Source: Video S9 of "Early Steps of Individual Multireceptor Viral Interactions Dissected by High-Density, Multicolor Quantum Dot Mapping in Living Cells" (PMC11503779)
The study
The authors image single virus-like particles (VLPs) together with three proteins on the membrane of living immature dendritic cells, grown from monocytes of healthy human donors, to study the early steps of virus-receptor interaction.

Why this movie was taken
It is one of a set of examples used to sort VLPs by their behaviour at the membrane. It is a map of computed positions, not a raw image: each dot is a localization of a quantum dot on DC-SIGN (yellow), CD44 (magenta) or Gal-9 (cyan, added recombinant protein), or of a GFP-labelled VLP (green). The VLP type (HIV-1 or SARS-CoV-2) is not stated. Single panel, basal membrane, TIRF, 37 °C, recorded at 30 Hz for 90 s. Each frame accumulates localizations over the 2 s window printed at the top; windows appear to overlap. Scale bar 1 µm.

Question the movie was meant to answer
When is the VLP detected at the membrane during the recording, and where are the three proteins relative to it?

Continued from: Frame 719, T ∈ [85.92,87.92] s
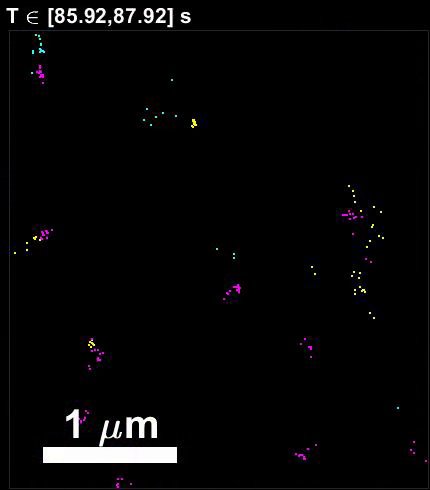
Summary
Dendritic cells can capture viruses through weak, multivalent lectin-glycan bonds, whose number and mobility probably set how firmly a particle is held. Here a VLP is already at the basal membrane at 0 s, then alternates between confined stops and looser excursions: it is released at about 4 s, held more firmly from 7 to 11.4 s, mobile until it is recaptured at about 16 s, and held until about 19 s. Its positions then thin out and end at about 22.3 s. Detachment, uptake out of the TIRF layer and GFP bleaching all remain possible, though bleaching is less likely because another VLP in the same set of recordings stays detected throughout. Labelled DC-SIGN, CD44 and Gal-9 come near in turn, but none stays with the VLP throughout.

Before and after its loss, many receptors switch between roaming and confinement and exchange neighbours within seconds. A few CD44–DC-SIGN pairs last much longer. One near a border stays together from about 5 to 25 s, runs 0.5 µm into a Gal-9 patch at 15.7–16.9 s and shares it with Gal-9 until about 23 s. Another travels together from about 36 to 54 s. A second three-protein meeting, at 55.5–57.5 s, is brief. The cortex, membrane domains or unlabelled partners could create the shorter traps. The final emptying, from about 86.2 s, reflects the end of the data.

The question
The movie answers this partly. The timing of detection is clear: the VLP is seen from the first window ([0,2] s) until about 22.3 s, with sparse positions from about 19 s and none in later windows ([24.96,26.96] s onward). Its arrival and the cause of its loss are not shown.

The proteins' places are clear only for labelled molecules. Gal-9 touches the VLP's edge in [0,2] s and intermingles with its track in [5.04,7.04] s. DC-SIGN comes within about 0.05–0.1 µm during recapture ([14.88,16.88] s). CD44 is usually 0.1–0.4 µm away, brushing the edge at about 17–17.7 s. The longest-lasting receptor groups form away from the VLP. Accumulated proximity does not prove binding.

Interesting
First, the VLP alternates between holds of a few seconds and sub-micrometre moves. This could reflect changing numbers of weak bonds, or a drifting receptor complex. The switching is fairly certain in this one particle; its cause is a guess. Vary VLP glycoprotein density, or add mannan to block DC-SIGN, and measure hold times.

Second, DC-SIGN often stays confined after labelled CD44 or Gal-9 leaves, as at 31–35 and 65–72 s. Local cortical or membrane traps could hold it. I am moderately confident, because unlabelled partners are invisible. Image actin alongside, perturb it, and compare with CD44 knockdown and denser labelling.

Third, CD44 and DC-SIGN can travel as a pair for many seconds: one takes joint steps of 0.2–0.4 µm at 36–39, 47.5 and 49 s before parting at about 54 s, and the earlier border pair does the same with Gal-9 joining. Shifting one protein's map against the other in ten ways gave no comparable long, jointly moving pair, so chance is unlikely. A transient complex or a moving membrane domain could carry both; in endothelium, CD44 tethered to the cytoskeleton restrains bystander proteins (PMC7548125). I am fairly confident of the joint motion, not of the link. Remove hyaluronan, perturb actin or block Gal-9, and measure pair lifetimes.

